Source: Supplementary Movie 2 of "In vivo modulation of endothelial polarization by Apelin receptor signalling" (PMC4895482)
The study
The authors made a transgenic zebrafish line with a labelled Golgi apparatus in endothelial cells, the cells lining blood vessels. They use the position of the Golgi relative to the nucleus as a readout of cell polarity, and study what influences it in living embryos.

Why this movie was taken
It is part of the basic description of endothelial cells in the trunk, without any stated treatment. The embryo is Tg(kdrl:NLS-EGFP);Tg(fli1a:B4GALT1-mCherry): endothelial nuclei are green, endothelial Golgi is red. Blood is not labelled. Confocal time-lapse of an anaesthetised, agarose-mounted embryo, starting at 30 h post fertilization, when circulation has only just begun. The text cites this movie for cells of the dorsal aorta. In the paper's figures anterior is left and dorsal is up; the movie itself carries no orientation or flow label. Single panel; the printed clock (h:min:s) runs from 0:00:00 to 14:29:60. Scale bar 20 µm.

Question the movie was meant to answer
Where does the Golgi lie relative to the nucleus in these endothelial cells, and does this change over time?

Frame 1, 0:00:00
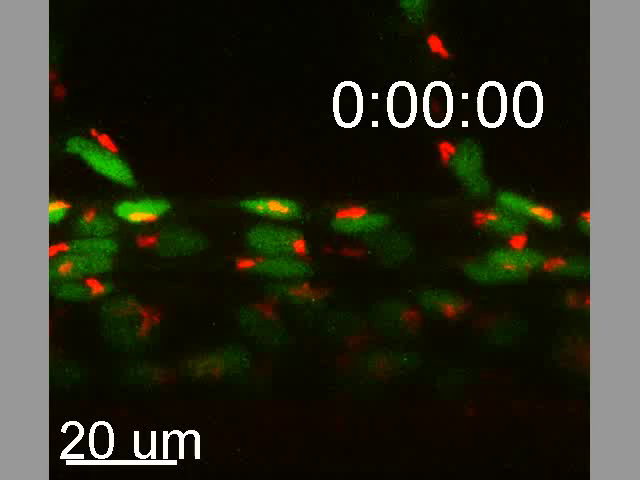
The endothelium of the trunk is caught here just as blood begins to flow through it. The compact band of elongated nuclei is most likely the dorsal aorta, with intersegmental vessels rising dorsally from it. The dimmer, rounder nuclei below probably belong to the posterior cardinal vein. In each cell, NLS-EGFP marks the nucleus and B4GALT1-mCherry the Golgi, which usually sits with the centrosome and microtubule-organizing centre. The nucleus-to-Golgi direction therefore reports the cell's front-rear axis. In other endothelia, the Golgi commonly faces the leading edge of migrating cells and, in many arteries, the upstream side under flow. The movie can test whether such an axis emerges as circulation continues.

At this point aortic nuclei already lie along the vessel axis, but their Golgi share no single direction. Some sit beyond the presumed anterior end of the nucleus, others at the opposite end, and several overlap the nucleus or flank it, so their axial polarity is unclear. Two neighbouring cells mid-aorta even appear to point opposite ways. In the two lower intersegmental cells, the Golgi lies beside the dorsal part of the nucleus, consistent with dorsal migration. Crowding makes some nucleus-Golgi pairings uncertain, and since neither flow nor orientation is marked, "anterior" rests on the paper's convention.

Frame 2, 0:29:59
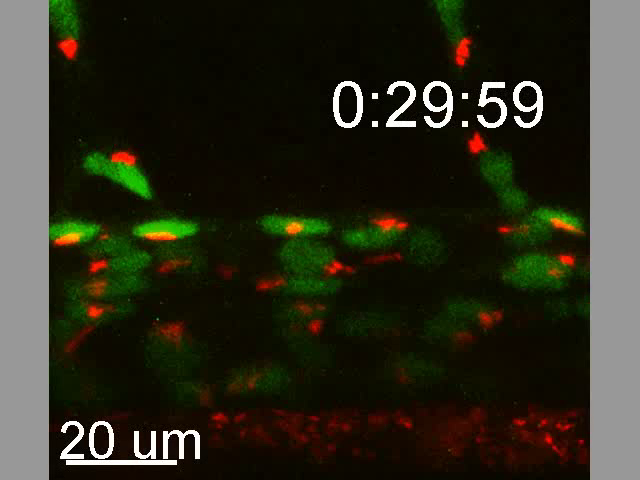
Over half an hour, the aortic endothelium has not settled on one axis, and polarity appears to be held or revised cell by cell. The mid-aortic neighbours that pointed opposite ways still do, while the next roof cell probably changed: its Golgi moved several micrometres along the nucleus, from slightly anterior to the presumed posterior end. Other roof cells keep theirs against or over the nucleus. Because the Golgi follows microtubules and the centrosome, such movement probably reflects cytoskeletal repositioning. The whole vessel shifted together, so that displacement is not migration.

In the more posterior intersegmental vessel, the lower cell's Golgi now leads dorsally instead of flanking the nucleus, which looks drawn out and pinched, as if pulled through a narrow sprout. This strengthens the dorsal-migration reading. Higher intersegmental cells seem to carry their Golgi ventrally, so the sprouts are not uniformly polarized. The speckles ventral to the vein lack endothelial nuclei and are probably autofluorescence.

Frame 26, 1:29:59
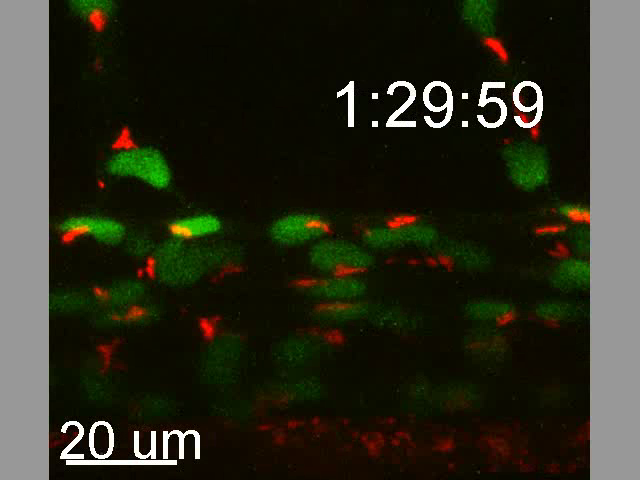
Over this hour, several aortic roof cells gain a clear axial polarity, but they do not agree on its direction. In the two most anterior, the Golgi ends up at the presumed anterior end of the nucleus; in one it had lain along the ventral side. The next cell does the reverse, its Golgi sliding from over the nucleus to the posterior end. The roof cell that seemed to have switched now carries its Golgi dorsal to mid-nucleus, so its earlier shift was probably transient wandering. In the opposed mid-aortic pair, only the lower cell still points clearly, anteriorly. A shared cue such as flow is therefore not yet visibly aligning these cells.

Both lower intersegmental cells now carry the Golgi dorsally. The posterior one's pinched nucleus has become compact, probably because its rear lobe was drawn into the sprout. The anterior vessel's upper nucleus moved several micrometres dorsally from the aorta with its Golgi trailing ventrally, so Golgi-first migration is not universal, unless tissue growth carried it.

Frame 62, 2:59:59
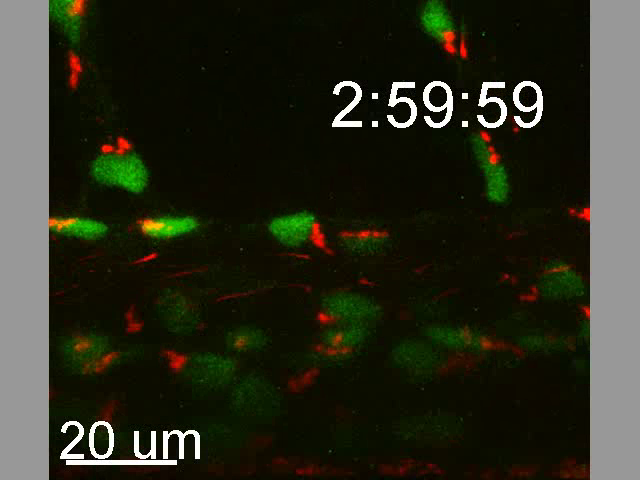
The dorsal aorta is probably opening its lumen. Its once-crowded nuclei now leave a nearly empty strip beneath the roof, while those of the presumed floor lie several micrometres further ventrally; a shift of the imaged plane could contribute. Thin Golgi-reporter streaks cross the strip without obvious nuclei. They may be stretched Golgi in flattened side-wall cells or labelled or autofluorescent material carried by flow.

The roof cells sharpen their polarity without agreeing on it. The two most anterior keep the Golgi at the presumed anterior end, although the second's first spread over its nucleus and then regathered. The next cell's Golgi slid off the nucleus to lie fully beyond its posterior end. If flow is the cue, these neighbours are not yet reading it alike. The mid-aortic pair can no longer be followed confidently.

The posterior sprout's lower nucleus lengthens again along the vessel, Golgi dorsal, without clear net ascent. Its earlier rounding was therefore probably reversible deformation, not a completed squeeze through the sprout.

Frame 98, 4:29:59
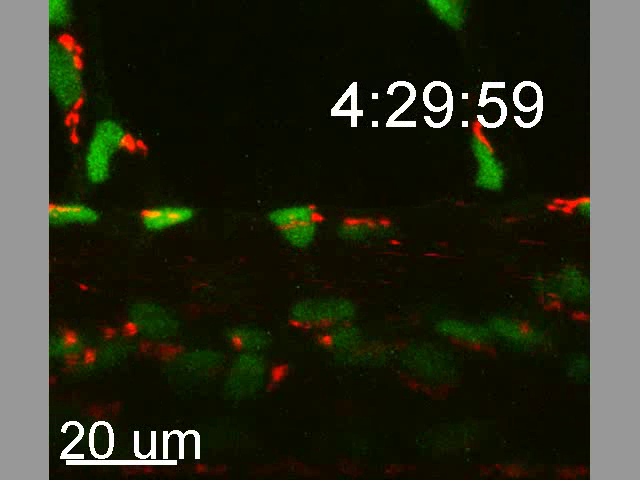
Intersegmental endothelial cells are repolarizing or moving along their vessels, while the aorta still lacks a shared axis. In the anterior vessel, an upper cell descends nearly 10 µm toward the aorta, Golgi leading, even as the aortic roof shifts slightly dorsally. This is probably directed migration; if arterial flow already runs dorsally here, the cell is moving upstream. If this is the cell that earlier rose Golgi-last, that rise was probably passive or temporary. Below it, the Golgi swings from the dorsal to the posterior side as the nucleus bends and reorients, so dorsal polarity is not fixed. In the posterior vessel, the upper cell's Golgi leaves its ventral position along the nucleus and the lower cell's stays dorsal.

In the aortic roof, the two anterior cells keep an anterior bias, but the third cell's Golgi returns partly over its nucleus, weakening its posterior polarity. The strip beneath persists, supporting a lumen, and its streaks keep changing, favouring flow-carried material over stretched Golgi.

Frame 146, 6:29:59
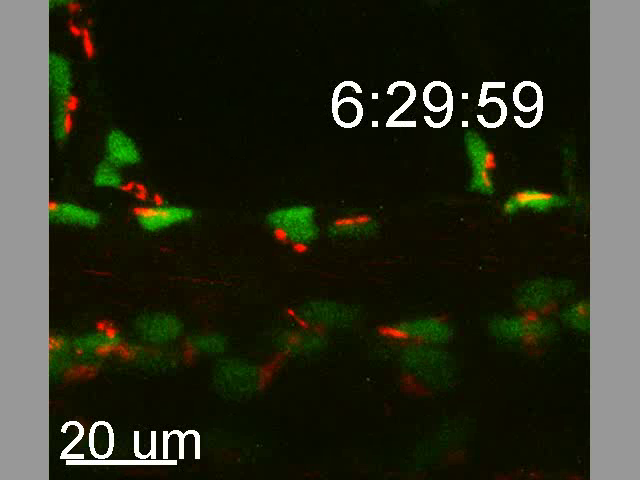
The lower intersegmental endothelial cells turn their polarity toward the aorta, while several aortic cells shift anteriorly. In the anterior vessel, the lower cell's Golgi rounds the posterior side of the nucleus in steps, then stretches ventrally, nearly reaching the roof. Its nucleus bends and pinches into two joined lobes, probably deformed by cytoskeletal pulling; a single Golgi cluster argues against division. The posterior vessel's lower cell follows, its Golgi sliding from the dorsal tip toward the ventral half without clear nuclear displacement, so repolarization need not accompany migration. The anterior vessel's upper cell descends further, Golgi ventral.

In the aortic roof, the second cell stays anteriorly polarized, while the third's Golgi passes from the posterior side along the lumen-facing side to the anterior-ventral side. A more posterior roof cell advances over 10 µm anteriorly, mostly early: its nucleus catches up with a leading Golgi, which then overlies it. If flow runs posteriorly, as expected, this is upstream migration. A shared anterior bias may be emerging, but remains incomplete.

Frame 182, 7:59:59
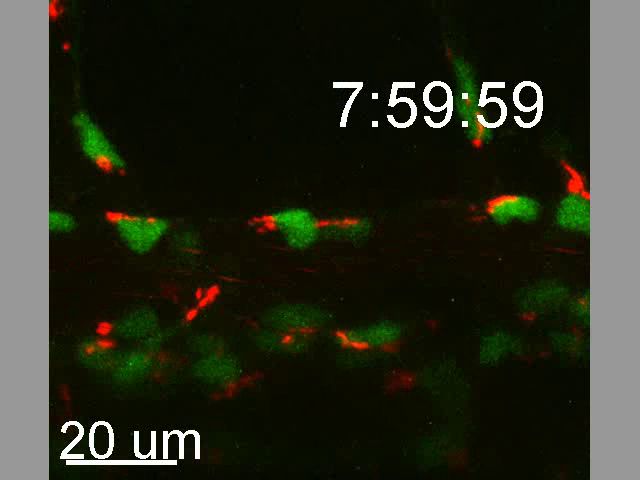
The aortic endothelium is moving toward a shared anterior polarity. In the roof, the third cell's Golgi, earlier ventral, regathers wholly beyond the anterior end of its nucleus. The next cell's extends anteriorly until it abuts that nucleus, and the second and fifth cells also carry theirs anteriorly. Polarity and movement are partly coupled: a floor cell advances about 8 µm anteriorly behind its Golgi, and a roof cell enters from the posterior edge Golgi first, yet the third nucleus stays put. If flow runs posteriorly, these cells are orienting upstream. One exception is a Golgi that stretches from the floor into a string, then regathers posterior-dorsally, perhaps in a side-wall cell.

In the anterior intersegmental vessel, the two nuclear lobes resolve into one nucleus, supporting reversible deformation; its Golgi stays ventral without net descent. In the posterior vessel, the ventral turn was temporary: the Golgi returned dorsally, then the nucleus apparently rose about 10 µm past it, unless another cell replaced it.

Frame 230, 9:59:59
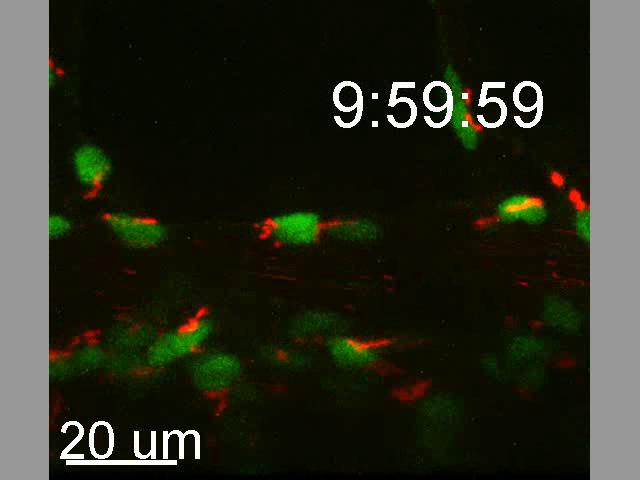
The aorta's shared anterior polarity does not consolidate: neighbouring cells now hold, lose or reverse it. In the roof, the third and fourth cells keep the Golgi anterior, but the second's spreads along the dorsal side of its nucleus and the fifth's main cluster slides over the nucleus toward the posterior half. On the floor, the cell that had followed its Golgi anteriorly reverses: its nucleus moves a few micrometres further forward while the Golgi ends up trailing posteriorly. The direction of movement and the Golgi axis can therefore uncouple, probably because nucleus and centrosome are moved separately by the cytoskeleton.

The stringy Golgi near the floor now appears to belong to a floor cell rather than a side-wall cell: an elongated nucleus comes up against it, then slides alongside.

In the anterior intersegmental vessel, the lower nucleus rounds up and descends about 4 µm behind its ventrally extended Golgi, supporting Golgi-led migration toward the aorta. In the posterior vessel, the nucleus apparently draws dorsally away from its Golgi, then returns beside it, so that polarity remains unstable.

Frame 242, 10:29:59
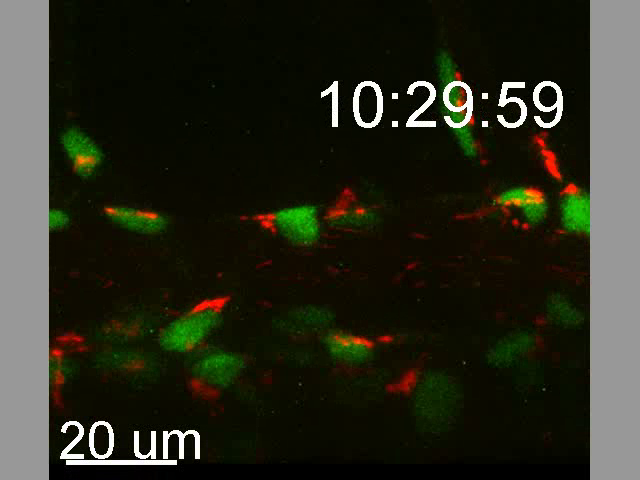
Aortic endothelial cells loosen their anterior polarity further rather than recovering it. In the roof, only the third cell keeps its Golgi clearly anterior. The fourth cell's spreads back over the dorsal side of its nucleus, and the second's stays stretched along its own. The fifth nucleus, already notched ventrally an hour earlier and smoother since, is deeply notched again. Its main Golgi cluster stays on the dorsal side while small fragments lie within the notch, probably because cytoskeletal forces load both organelles. The thin strand beyond its anterior end was there before and has no clear owner. On the floor, the posteriorly polarized cell's Golgi slides largely back over its nucleus, whereas its anterior neighbour's gathers beyond the posterior-dorsal end.

In the anterior intersegmental vessel, the Golgi withdraws about 4 µm to overlie the ventral half of its nucleus, and the nucleus shifts slightly dorsally, even allowing for the roof's small dorsal drift. Golgi-led descent has therefore paused. In the posterior vessel, nucleus and Golgi lengthen together without a clear leading end. The cell at roof level by the posterior edge comes back into view, with Golgi at its anterior-dorsal side; the long dorsal strand nearby may belong to another cell.

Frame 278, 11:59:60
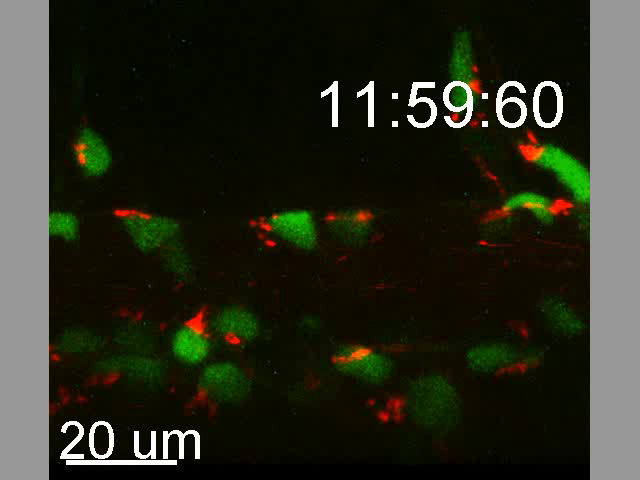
An endothelial cell at the posterior edge of the field, level with the aortic roof, climbs dorsally behind its Golgi. The long dorsal strand first condenses into a compact cluster. The nucleus then extends toward it, ending as a curved rod with the Golgi at its anterior-dorsal tip. The strand I had left unassigned therefore probably belonged to this cell. It is probably heading for the nearby intersegmental vessel. It may be a venous sprout passing the aorta: in other embryos, such sprouts start leaving the cardinal vein at about 30-32 h and join intersegmental vessels (PMC6737902). An aortic cell leaving the roof is also possible, because the cell's origin lies outside the field. A Golgi cluster left at the roof now borders the fifth cell's posterior end, but its owner is uncertain.

In the posterior intersegmental vessel, the nucleus shortens and shifts about 6 µm dorsally with its Golgi largely ventral, so Golgi-first movement is still not a rule. The anterior vessel's Golgi leaves its ventral position for the nucleus's anterior flank.

Roof polarity remains mixed: the second and third cells point anteriorly, while the fourth's Golgi stays spread out. On the floor, a bright nucleus rounds up beneath a lumen-facing Golgi, beside a newly distinct nucleus. Neighbour rearrangement seems likelier than division, as no mitotic figure is seen.

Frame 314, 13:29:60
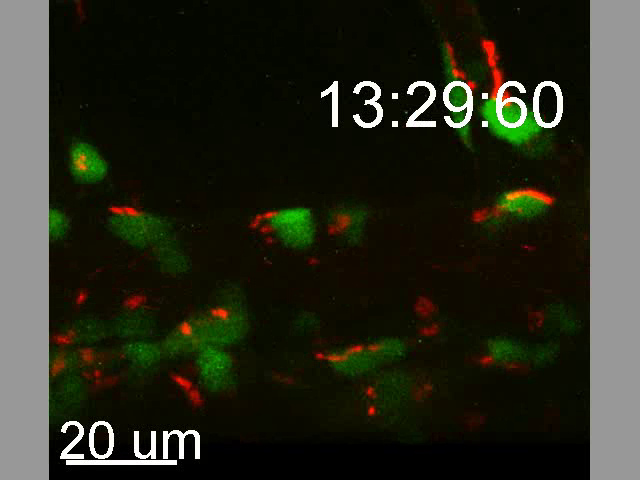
The climbing endothelial cell keeps its Golgi in front and reaches the posterior intersegmental vessel, making it the clearest Golgi-led migration here. Its nucleus moves about 10 µm anterior-dorsally, shortens and rounds up, while the Golgi goes from a compact cluster to a strand over 10 µm long pointing up the vessel. The resident nucleus thins along the opposite wall, its Golgi now extending dorsally on the side facing the newcomer. The two may flank a widening or shared lumen. The route suits a venous sprout, and in other embryos resident cells move dorsally in vessels that become veins (PMC6737902), but the cell's origin was out of view.

On the aortic floor, the bright rounded cell probably enters mitosis. Its Golgi loosens into fragments at 12:59:60. By 13:29:60, NLS-EGFP there has dropped to about 60% of its intensity and spread over a wider, tapering area holding two Golgi clusters, as expected when the nuclear envelope opens. The nucleus just ventral does not dim, so fading of the whole field is not the reason; overlap with a neighbour could add to the area.

The aorta regains some anterior bias. The fourth roof cell's Golgi gathers anteriorly, joining the second and third. Farther back on the floor, one nucleus lengthens beneath a Golgi reaching past its anterior end, and its posterior neighbour's Golgi shifts anteriorly. The unassigned cluster slides onto the fifth roof cell as its notch smooths out, so it is probably that cell's Golgi; the dimmer anterior one may be a neighbour's.

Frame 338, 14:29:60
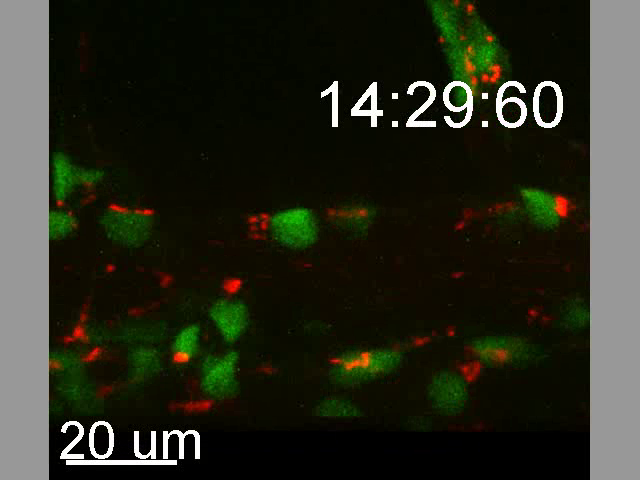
The climbing cell probably enters mitosis inside the posterior intersegmental vessel, which would explain why it loses its Golgi-first axis. It ascends more than 10 µm, mostly early, while its Golgi breaks into clusters over and ahead of the nucleus. NLS-EGFP then spreads over a larger area that follows the vessel's outline, its brightest level down by over a third, and the Golgi scatters into small pieces, with a ring-like group ventrally. This is what nuclear envelope breakdown and mitotic Golgi fragmentation should look like; an intersegmental cell in the study's Supplementary Movie 1 looks similar just before becoming two. No daughters are seen yet, and flattening or overlap with the resident nucleus could contribute.

The probable division on the aortic floor resolves into two nuclei, about 9 µm apart by the end, each with its Golgi on the outer side, so the presumed sisters point opposite ways. More ventrally, a presumed venous cell may do the same: a dim nucleus flanked by two Golgi clusters gives way to two separated nuclei.

The aorta ends without a shared axis. The fifth roof cell's Golgi slides along the dorsal side to a compact posterior cap, while the dim anterior Golgi stays behind beside a faint nucleus, confirming a neighbour. The third cell remains anterior, but the second's nucleus shifts a few micrometres anteriorly beneath its Golgi, weakening its bias. A dimmer nucleus that had overlapped its ventral side, probably a side-wall cell's, leaves the imaged plane. Farther back on the floor, two anteriorly polarized Golgi return over their nuclei.

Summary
Endothelial cells in the trunk reposition the Golgi, and probably the associated centrosome and microtubules, independently of the nucleus. Their polarity is therefore adjustable. At 0:00:00, aortic nuclei already align with the vessel, but their Golgi point in mixed directions. By 2:59:59, a nearly nucleus-free strip separates roof from floor, probably an opening lumen. Individual roof cells then sharpen or reverse their axes, and from about 6:30 to 8:00 most trackable ones place the Golgi at the presumed anterior side. This bias loosens by 10:00–10:30, partly returns at 13:30 and is mixed again at 14:30, when one roof cell ends posteriorly polarized.

Intersegmental cells first carry the Golgi dorsally, then turn it toward the aorta around 4:30–6:30. The two vessels then differ: in the anterior one the lower cell stays low, its Golgi mostly ventral or over the nucleus, while nuclei in the posterior one are found higher. In other embryos, ventral polarity marks arterial vessels and dorsal polarity and movement mark those becoming veins (PMC6737902), so the two may have different fates. From about 12:00, a cell climbs behind its Golgi from roof level to the posterior vessel. There its Golgi fragments and its NLS-EGFP spreads, probably mitosis. A floor cell probably divides between 13:00 and 14:00. Other cells move with the Golgi trailing, so Golgi-first migration is common but not obligatory.

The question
The movie answers this partly. It clearly shows that Golgi position changes over time: the third roof cell's Golgi moves from over the nucleus (0:00:00) to its posterior end (2:59:59), then to its anterior end, where it stays from about 7:00 to the end. The aortic roof develops an anterior tendency, strongest at 7:59:59, which would be upstream if flow runs posteriorly. It is not stable or universal, as 10:29:59 and 14:29:60 show. Few cells can be tracked, positions are sampled only every 30 min, floor pairings are uncertain, and neither flow nor orientation is marked. The movie therefore cannot show that flow sets the axis.

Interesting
1. Division may reset polarity. The climbing cell loses its Golgi-first axis as its Golgi fragments and NLS-EGFP leaves the nuclear outline, and the presumed floor sisters end with Golgi facing apart. I am fairly confident of the floor division, but the climbing cell's daughters are not seen. It may be a venous sprout or an aortic cell, as its origin is out of view. A chromatin marker imaged every few minutes, with photoconversion of venous or aortic cells, would test both.

2. Nuclei bend, pinch and notch reversibly, as in the anterior intersegmental cell around 6:00–7:30 and the fifth roof cell, notched repeatedly from about 9:00 and smoother by 13:30. Cytoskeletal forces may load the nucleus and Golgi together. The deformation is clear; the cause is a guess. Imaging microtubules and actomyosin while acutely inhibiting each would separate their roles.

3. Thin streaks of Golgi-channel signal cross the aortic lumen and differ in every new frame. They are probably labelled or autofluorescent material carried by flow, blurred during scanning. They are essentially absent between the vessel walls in the study's Supplementary Movie 4, where the larva is treated with BDM, though that animal is older. My confidence is moderate. Fast imaging, briefly stopping the heart at this stage and imaging siblings without the reporter would test this.

